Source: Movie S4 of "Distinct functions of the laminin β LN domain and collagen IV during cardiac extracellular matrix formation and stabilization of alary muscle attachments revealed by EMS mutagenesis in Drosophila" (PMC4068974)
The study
The authors screened chemically mutagenised Drosophila for embryonic heart and muscle defects, and study mutants in extracellular matrix genes, including LanB1 (laminin β chain). The heart (dorsal vessel) forms from two rows of cardioblasts that meet at the dorsal midline, flanked by pericardial cells. Alary muscles normally link it to the lateral epidermis.

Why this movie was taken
It is a live recording of a double mutant, org-1 OJ487; LanB1 S0733 (label "org-1; S0733"). S0733 is a missense mutation in the laminin LN domain; the org-1 null mutation prevents alary muscles from forming. Green: Hand-GFP (cardioblasts, pericardial cells, anterior lymph gland, nuclei of circular visceral muscle), plus the heart reporter tinC*-GFP. Red: RFP reporters for org-1-positive somatic muscles and longitudinal visceral muscle. Single panel, one embryo, stages 15 to 17, confocal stacks of about 20 sections 3 µm apart. Printed clock (hours:minutes) runs from 00:00 to 08:51, about 3 min per frame. No scale given. Arrows and arrowheads were added by the authors.

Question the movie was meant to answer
In this laminin mutant without alary muscles, how do cardioblasts and pericardial cells move, and where do they lie relative to each other over time?

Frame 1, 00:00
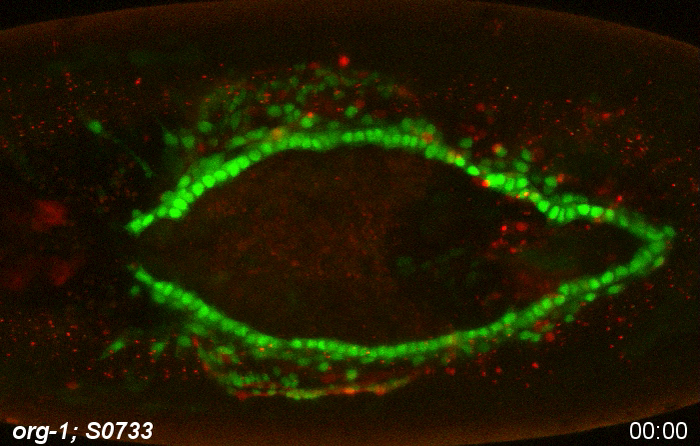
The heart of this embryo is still two separate rows of cardioblasts, travelling dorsally with the closing epidermis. Normally, the rows meet at the dorsal midline, match up cell to cell and enclose a lumen, while pericardial cells stay attached alongside through extracellular matrix. Laminin trimers form a basement membrane network by joining through their LN domains, so the S0733 missense change in LanB1 probably weakens that network. Alary muscles normally tether the heart to the lateral epidermis. Because org-1 loss removes them, the movie can test whether cardioblasts and pericardial cells stay together without laminin function when this muscle pull is also absent.

At 00:00, around stage 15, the bright GFP-positive rows converge at the posterior tip but remain apart at the anterior end and widely separated mid-trunk, around the still-open dorsal gap. Dimmer GFP-positive cells, probably pericardial, lie mostly just lateral to the cardioblasts, so no broad separation is evident yet. The rows are largely continuous, although one thins to widely spaced cells next to a cluster in its posterior half, a local irregularity whose cause one frame cannot show. Farther lateral, small GFP nuclei with RFP strands probably mark visceral muscle around the midgut.

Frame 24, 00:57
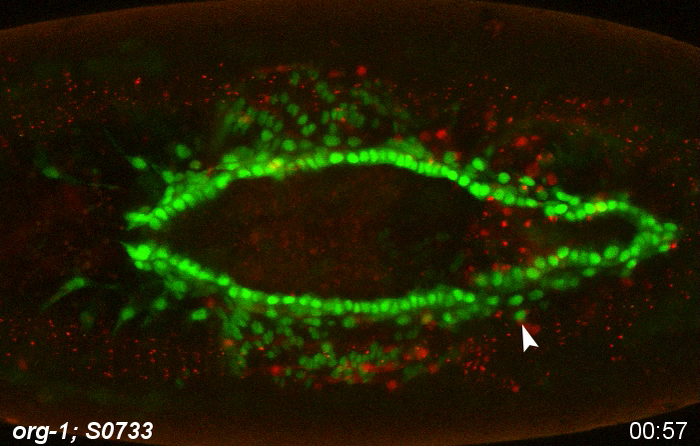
The two cardioblast rows keep moving toward the dorsal midline. The mid-trunk gap narrows by roughly a third in 57 minutes, steadily rather than in a burst. Probably, the closing epidermis and contracting amnioserosa, both unlabelled here, carry the rows while the cardioblasts also crawl, so forward transport still works in this laminin mutant.

Cohesion is less secure. Beside the posterior half of one row, the arrowheaded GFP cell, probably pericardial, lies close to the cardioblasts at 00:24 but advances less than they do, so the space between them widens. By 00:45 to 00:57 the nearby cardioblast row itself has developed a step, its two segments no longer aligned. Weakened matrix adhesion could explain both, and alary muscle pull cannot be the cause if the org-1 mutation has removed those muscles, though uneven closure remains possible. In the opposite row, the thin stretch noted at 00:00 has filled in, so that irregularity was at least partly transient.

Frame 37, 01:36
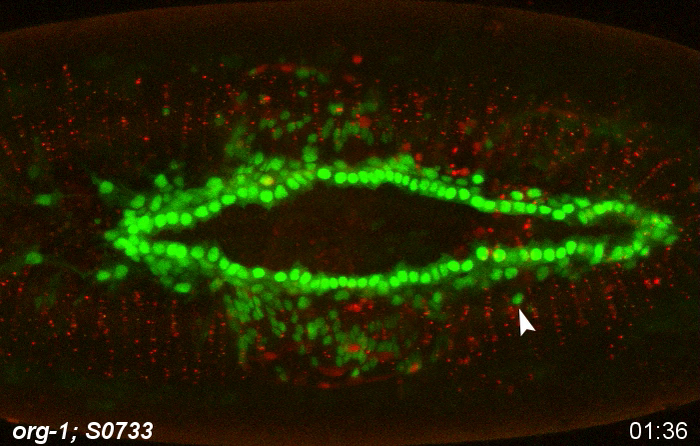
The two cardioblast rows now make contact at the anterior end of the heart as well, while the mid-trunk gap shrinks by just over a quarter in 39 minutes. The anterior tips meet at about 01:09 to 01:18, leaving a lens-shaped opening joined at both ends. The already narrow stretch next to the posterior tip keeps closing too, by about a fifth, so all parts of the heart converge, fastest where the rows are farthest apart. Dorsal transport and first contact therefore do not require alary muscles or fully functional laminin, though contact does not prove proper matching or lumen formation.

The arrowheaded cell, probably pericardial, now advances about as fast as the nearby cardioblasts but does not regain its lost ground. It may still be carried by surrounding tissue, so lasting separation is not yet shown. The step in that row shrinks, favouring a temporary local lag over a permanent break. The sharper cardioblasts and sudden rows of RFP puncta from 01:30 probably reflect a focal shift, not new expression.

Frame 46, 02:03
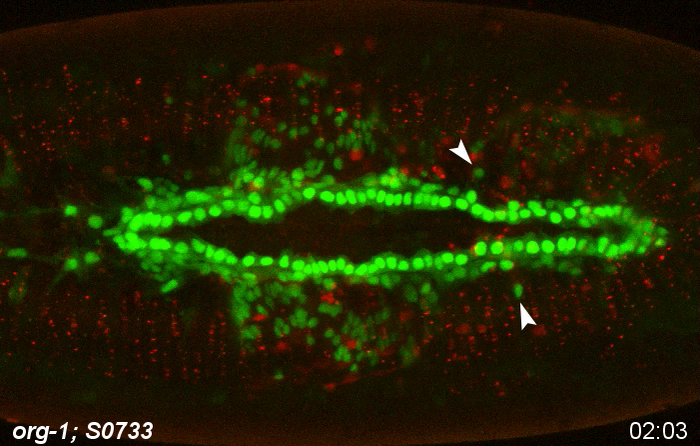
The cardioblast rows keep converging: the mid-trunk gap shrinks by about a third in 27 minutes, at a similar or slightly higher absolute speed than before, and the narrow posterior stretch closes by a further fifth or so. Faint GFP-positive points along the rows' inner edges may be cardioblast protrusions; leading-edge protrusions are known in other embryos.

As they approach, one mid-trunk row changes from a smooth file to a crowded, slightly wavy one. The opposite row keeps a kink in its anterior half and gains a sharp step in its posterior half, so cells are not advancing evenly, perhaps because of crowding or weakened matrix support.

Beside that step a second cell, probably pericardial, is left behind as it happens. At 01:39 to 01:42 it still touches the outermost bright cell of its row; that neighbour then moves dorsally with the row while the dim cell hardly moves, and a clear space opens by 01:48 to 01:54, just before an arrowhead marks it. The cell is thus lost by failing to follow, which suggests a weak link to its neighbour rather than an outward pull. The first arrowheaded cell, on the other side, moves dorsally with its row without closing the space. Most dim GFP-positive cells remain beside the cardioblasts.

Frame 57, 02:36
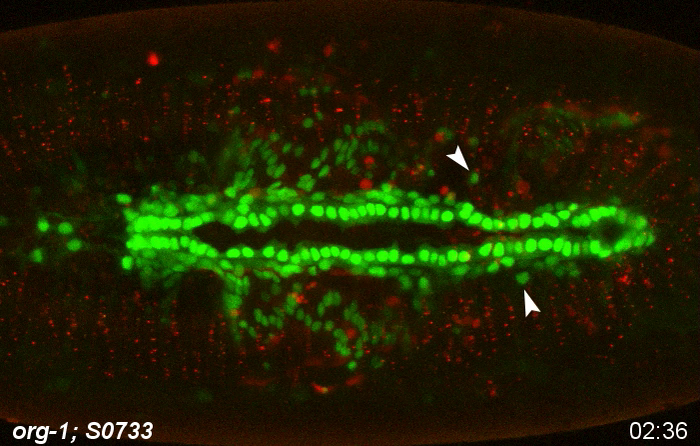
The cardioblast rows continue closing, but more slowly: the mid-trunk gap shrinks by almost 40% in 33 minutes, an absolute speed roughly a third lower than just before. At the anterior end, the rows now lie closely side by side over several cells, so first contact has extended into zipper-like apposition. At the posterior end, a rounded pocket persists while the stretch just anterior to it narrows. The posterior tip itself has begun to draw back toward the head, perhaps because no alary muscles hold it in place.

Alignment partly recovers: the crowded, wavy mid-trunk row straightens and the opposite anterior kink shallows, probably as crowding or uneven tension eases. The step in the posterior half of that opposite row remains, so correction is local.

The two marked cells, both probably pericardial, now behave differently. The first-marked cell moves dorsally faster than its slowly moving row and recovers about a third of its distance. The second-marked cell, beside the remaining step, advances no faster than its row and stays stranded. Weak matrix attachment could permit both outcomes, so initial displacement does not necessarily mean permanent detachment.

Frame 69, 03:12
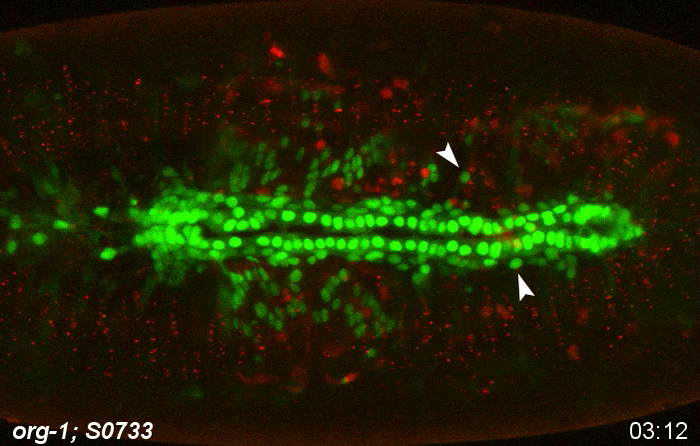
The cardioblast rows are nearly joined: mid-trunk spacing falls by about half in 36 minutes, with the approach still slowing as the rows come close, leaving a narrow slit. The rounded posterior pocket also collapses to a slit, so final apposition proceeds without alary muscles and despite the laminin mutation. The posterior step is not erased. Both rows now bend together there and lie close, suggesting that the cardioblasts adapt to each other's position, probably through mutual adhesion; correct cell matching cannot be judged. The posterior tip draws back a little farther toward the head.

The marked cells, probably pericardial, diverge further. The first-marked cell completes its recovery: by about 02:54 it lies beside its row and stays there. The second-marked cell makes almost no dorsal progress while its row moves on, so its separation grows by about a third. It shifts slightly anteriorly along with the nearby heart, so it may still be carried by surrounding tissue. Most dim GFP-positive cells still flank the cardioblasts, consistent with patchy rather than general loss of attachment.

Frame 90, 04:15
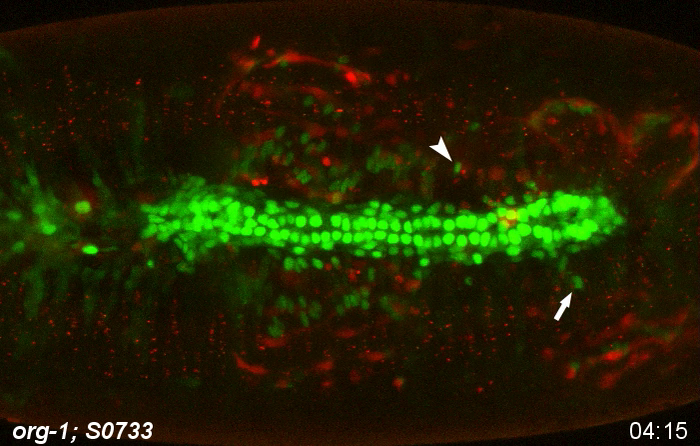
The cardioblasts now complete mid-trunk closure: the slit is almost gone by about 03:42 to 03:54, after which the rows stay side by side and dorsal travel slows. Rows that no longer advance have probably begun holding each other through cell-cell adhesion, so laminin function and alary muscles are not essential for apposition. The heart still bends in its posterior half, and a small space remains near the tip, which keeps retreating toward the head. Nuclear labels cannot show whether a lumen has formed.

Pericardial attachment stays the weaker step. The second-marked cell stops advancing and drifts slightly laterally, leaving it stranded, while the first-marked cell stays against its row. A newly arrowed cell, also probably pericardial, is pulled away after keeping up. From 03:12 it hangs at the outer edge of a small clump beside the posterior heart; around 03:57 it stretches and then moves outward, with a thin GFP-positive strand still joining it to the clump at about 04:03 to 04:12. A cell drawn out on a strand appears to be under tension, so something lateral probably holds or pulls it, or the cell itself migrates away. With org-1 loss removing alary muscles, that something should be another, unlabelled tissue, and weak matrix adhesion probably lets the cell go.

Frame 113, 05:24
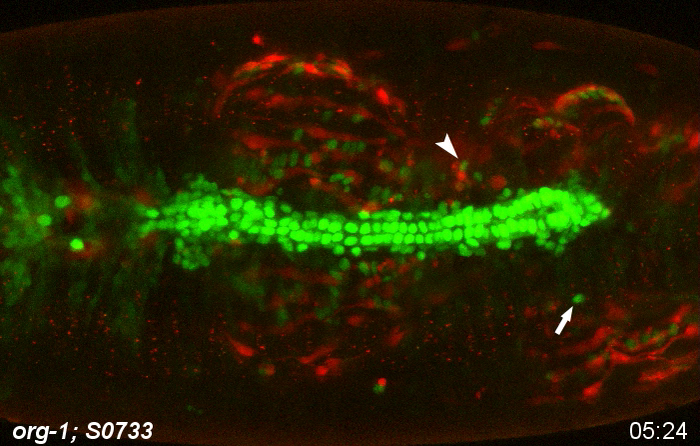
The cardioblast rows stay joined while the heart changes shape as one cord. The posterior step smooths into a broad bend and the small space near the tip almost closes, as expected if cardioblasts adhere firmly to each other. An RFP-positive cluster of uncertain identity sat over the bend and leaves it after about 05:00; whether it held the step open is unclear.

Pericardial attachment keeps failing locally. The strand that joined the arrowed cell, probably pericardial, to the heart's edge is no longer visible by 04:18. The cell holds its place until about 04:27, steps laterally by 04:48, then stays there, clearly isolated. The outward step therefore follows the visible break by some ten minutes, so it is not simple recoil from that break: a last, unseen link may give way, neighbouring tissue may drag the cell, or it may crawl. With alary muscles absent, it supports weak matrix adhesion, whatever supplies the force. The arrowheaded cell on the other side remains stranded, while many dim GFP-positive cells still flank the heart.

Visceral muscle strands and nuclei stand out more around the bulging midgut, probably partly because the gut reshapes into the imaged depth.

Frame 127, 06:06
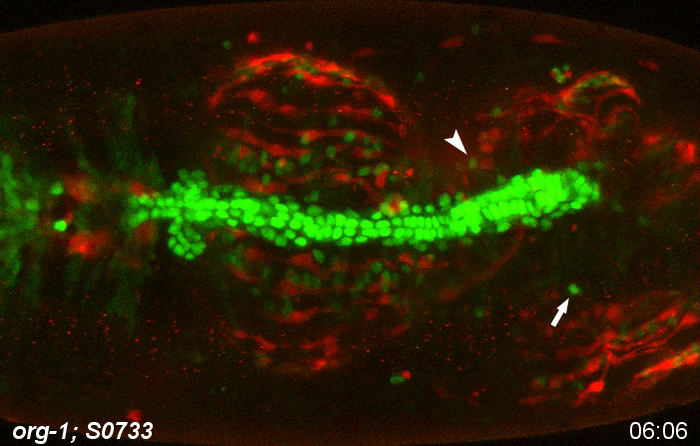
The joined heart now bends as a single cord. Between about 05:27 and 05:48 its posterior part swings sideways toward the arrowheaded cell, so the bend that had smoothed out steepens again. The shift after 06:00 carries the whole heart the same way without adding to the bend. The cardioblast rows stay together through this, showing that their mutual adhesion holds. Nuclei in the posterior part look more crowded and overlapping, perhaps because the cord tilts or twists. The swelling midgut may push on it, and missing alary muscles may leave it poorly steadied, but this movie cannot separate these causes.

The arrowed cell, probably pericardial, shifts only slightly while the heart moves away, so its separation grows without a new outward jump. The arrowheaded cell stays detached; its gap narrows mainly because the heart swings toward it.

At the anterior end, two GFP-positive clusters, probably lymph gland lobes, become more distinct from the narrowing cord. The cord extends farther forward while its posterior tip keeps retreating in the same direction, so the heart slides headward as a unit, as if poorly anchored at its rear. Visceral muscle strands now arch more clearly around the midgut, consistent with continuing gut reshaping.

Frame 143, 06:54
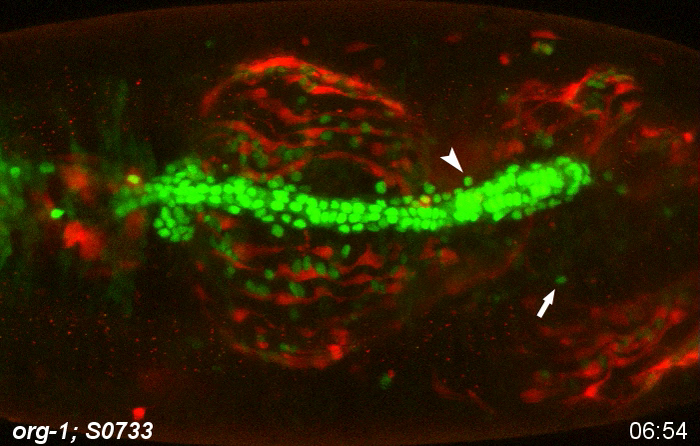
The long-stranded arrowheaded cell, probably pericardial, now comes back toward the heart. Most of the approach falls between about 06:30 and 06:45, and by 06:54 it lies almost against the posterior cord. The cell itself moves inward, so cord swing alone cannot explain this. Its earlier detachment was therefore not permanent, though being carried back by shifting tissue is as plausible as active migration. The arrowed cell on the other side moves roughly with the heart and remains well separated.

Mid-trunk attachment looks looser. One GFP-positive cell, probably pericardial, lies close to the cord at 06:15 but stands clear of it by 06:54, and an elongated nucleus on the opposite side also lies farther out. Beside the first, a visceral muscle strand forms a clearer arch, so the reshaping midgut may help displace weakly anchored cells.

The cardioblast cord stays continuous and keeps its posterior bend, so cardioblast cohesion still outlasts pericardial attachment.

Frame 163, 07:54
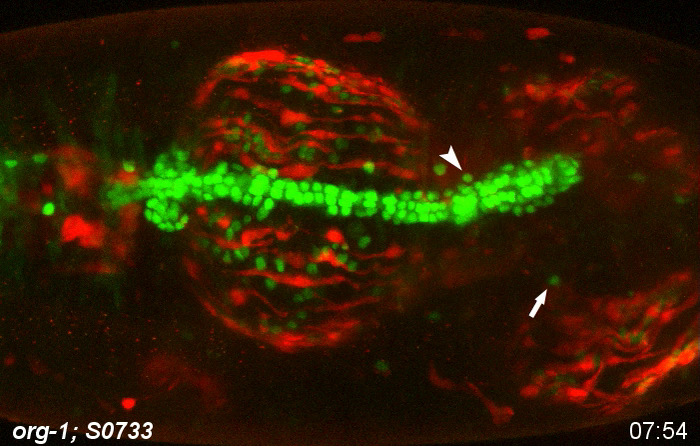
The mid-trunk pericardial detachment persists while the gut beside it changes shape. The arched visceral muscle strand flattens, mainly from 07:24, closing much of the dark space between midgut and heart. Yet the GFP-positive cell noted there at 06:54, probably pericardial, drifts slightly anteriorly and lateral to the cord, ending a little farther out. This weakens the earlier idea that the arch was holding it away and favours poor matrix anchorage, although other gut movement could still carry it.

A second probable pericardial cell, just anterior to the arrowhead, stands clear from about 07:24. The arrowheaded cell stays close to the heart, so its return lasts, though attachment is unproven. The arrowed cell remains stranded on the other side.

The cardioblasts stay joined, and the posterior bend, briefly sharper near 07:24, eases by 07:54. Posterior nuclei look less crowded, perhaps because the cord untwists or changes depth. Small mid-trunk gaps between nuclei probably reflect spacing within the cord, as both sides still move together.

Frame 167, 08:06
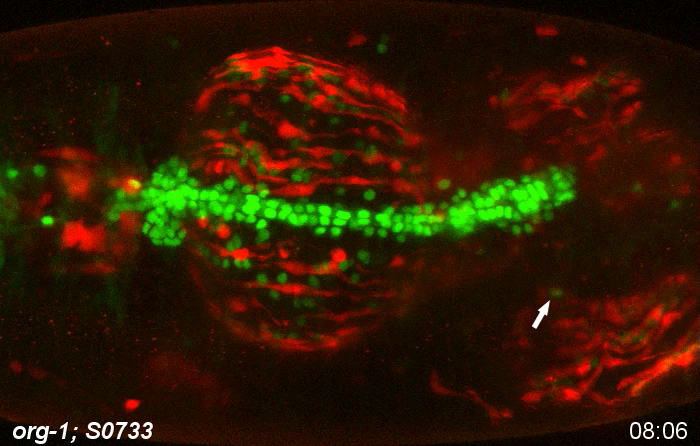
The embryo's internal tissues roll together toward the arrowed cell's side, mostly between 08:03 and 08:06. Heart, midgut muscle and head GFP-positive cells all shift that way, so this is not heart migration. Small body-wall muscle contractions may turn the embryo inside its eggshell, as known around stage 17, but passive rolling is possible.

The roll acts as a small natural test of attachment. The cardioblasts stay joined, with two files clearer mid-trunk and the posterior bend nearly unchanged. The arrowed cell, probably pericardial, shifts along but gains no ground. The detached mid-trunk cell on its side also keeps its distance, so shared movement does not mean attachment to the heart. On the other side, a loose cell beside the mid-trunk looks closer to the cord, though the changed viewing angle could narrow the gap.

The arrowheaded cell becomes hard to separate from the heart after 07:57, fitting continued closeness without proving reattachment.

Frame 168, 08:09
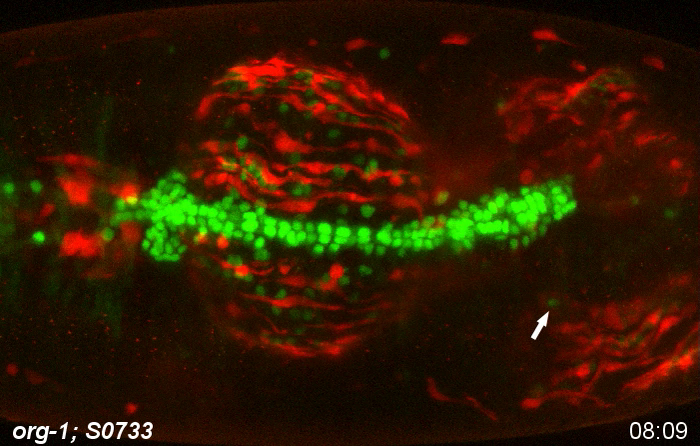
The embryo keeps rolling toward the arrowed cell's side. Heart, head cells and the midgut surface beside the heart all shift together by a similar amount, while the midgut's lateral edges move only about half as far. Extra RFP-positive patches, probably body-wall muscle, come into view along the opposite flank. This pattern fits rotation about the long axis better than sideways sliding. Its cause, active muscle contraction or passive turning, remains open.

The cardioblasts ride through the roll as one cord, with paired nuclei still visible mid-trunk and the posterior bend unchanged. The arrowed cell, probably pericardial, moves less than the heart, so its gap narrows slightly. The loose mid-trunk cell on that side shows the same small narrowing, while its counterpart opposite does not, so a changed viewing angle explains this better than reattachment. Nearby visceral muscle strands look wavier anteriorly, perhaps from local gut contraction or slackening.

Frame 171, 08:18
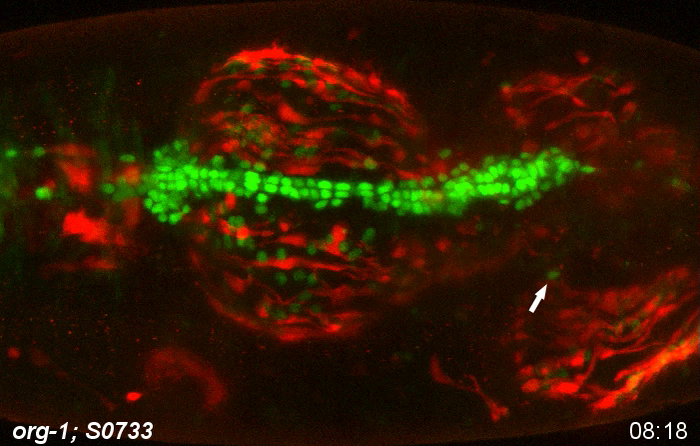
The embryo now rolls back. After small opposite shifts of the heart at 08:12 and 08:15, most of the reversal comes by 08:18, carrying the mid-trunk heart away from the arrowed cell's side. The midgut's lateral edges move much less, which again fits rotation about the long axis. Probable body-wall muscles fade from one flank and a curved strand appears on the other by 08:15, before the main heart shift. This back-and-forth favours muscle twitches over passive settling, though neither is shown directly.

The cardioblasts withstand the reversal: paired nuclei stay aligned mid-trunk and the cord bows slightly less. The arrowed cell, probably pericardial, moves about as far as the nearby posterior heart and remains isolated. The gap between the mid-trunk heart and the loose cells on that side widens again, supporting viewing angle, not reattachment, as the cause of the earlier narrowing. The anterior visceral strands lose their sharp waves, so that shape was temporary, perhaps reflecting gut contraction.

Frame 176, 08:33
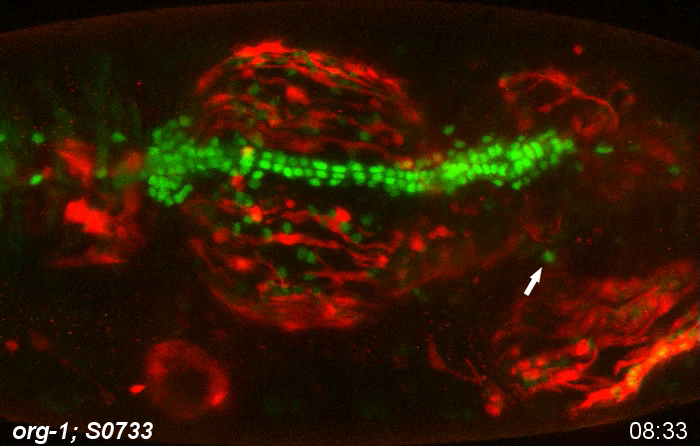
The embryo keeps rocking instead of settling. Heart and head cells swing farther away from the arrowed cell's original side by 08:21, return by 08:24, hold nearly still until 08:30, then swing again by 08:33. This stop-and-go pattern strengthens the case for intermittent body-wall muscle contractions. A curved RFP-positive structure on that flank, perhaps muscle or a gut loop, becomes a full ring at 08:33, consistent with tissue turning into the imaged depth.

The cardioblasts stay joined through each swing, with paired files clear mid-trunk. Posterior nuclei look less overlapping at 08:33, probably because the cord is seen from another angle. The arrowed cell, probably pericardial, shifts almost as far as the heart but remains isolated.

At the posterior tip, one GFP-positive cell close to the cord at 08:18 stands clear by 08:24 and stays apart through the later swings, so viewing angle alone is unlikely. Its identity is uncertain, but weak matrix anchorage could explain this small separation.

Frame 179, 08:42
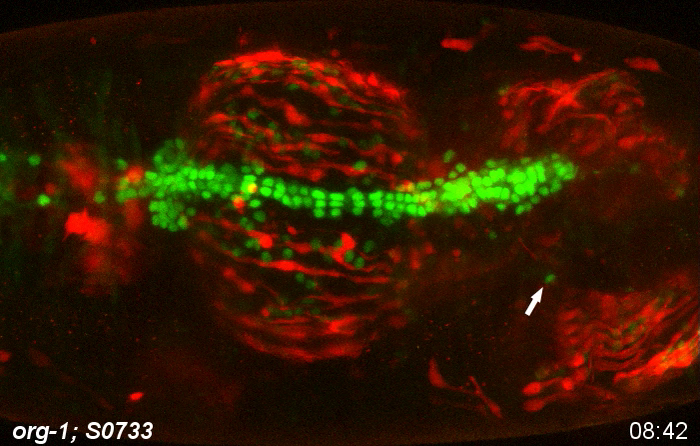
The embryo rolls back toward the arrowed cell's side, continuing the intermittent rocking expected from body-wall muscle contractions. It stays nearly still until 08:36. At 08:39 the midgut edges have shifted and probable body-wall muscles have appeared along the opposite flank, yet the sharp cardioblast nuclei remain in place; by 08:42 the heart has shifted too. Faint GFP haze displaced toward the arrowed side at 08:39 suggests that the embryo moved while the stack was being recorded, so the turn was probably much faster than the frame interval. The apparent muscle-before-heart order at 08:15 may have the same cause.

The cardioblasts withstand this abrupt turn, with paired nuclei and the posterior bend kept. The arrowed cell, probably pericardial, moves only about three-quarters as far as the heart, so its gap narrows slightly, again fitting rotation rather than reattachment. The flank ring is lost from view, as expected for turning tissue. The loose posterior-tip cell can no longer be followed clearly, so its lasting separation remains unconfirmed.

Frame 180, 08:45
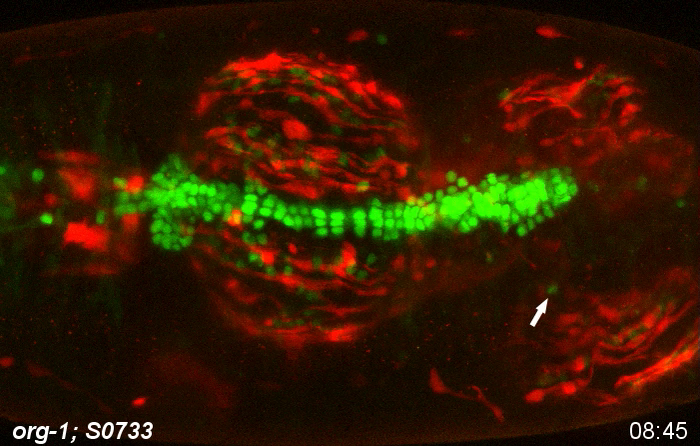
The embryo rolls further toward the arrowed cell's side, extending the turn that began around 08:39. Heart, head cells and the opposite midgut surface next to the heart shift together. The outer midgut edge on the opposite side hardly moves, while the one on the arrowed side recedes toward the heart, probably because that muscle turns below the imaged depth, though local gut narrowing could add to this. This again fits rotation about the long axis, probably driven by body-wall muscle twitches.

The cardioblasts stay joined, keeping their mid-trunk files and posterior bend. An extra GFP-positive nucleus emerges on the heart's opposite side mid-trunk, most likely turned into view rather than newly positioned.

The arrowed cell, probably pericardial, moves only about 60% as far as the nearby heart, and loose mid-trunk cells on that side about two-thirds. Their gaps therefore narrow without evidence of reattachment, as in earlier turns toward this side. The arrowed cell remains isolated.

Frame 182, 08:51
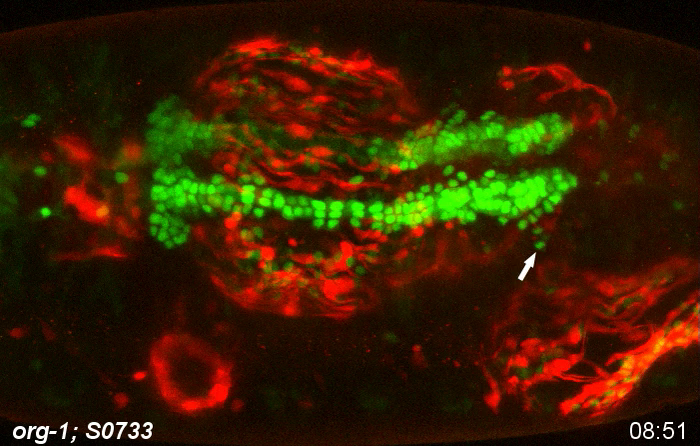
The embryo, nearly still until 08:48, abruptly rolls back, away from the arrowed cell's side, while the last stack is being recorded. The heart therefore appears twice: a bright cord near its previous place and a dimmer, displaced copy with the same posterior outline and a matching anterior cluster. The cardioblast rows have not separated. This supports the 08:39 reading that turns outpace the frame interval, as expected of muscle twitches. The flank ring returns, as it did in the 08:33 swing.

The arrow now marks a GFP-positive cell just beside the bright cord, with smaller ones between them, but this is not good evidence of reattachment. A faint spot remains at the arrowed cell's old position, so this cell, probably pericardial, may also be recorded twice; its shift of roughly two-thirds the heart's fits earlier turns. Its identity here remains uncertain.

Overall, cardioblast cohesion outlasts patchy pericardial attachment without alary muscles, consistent with weakened laminin-dependent anchorage.

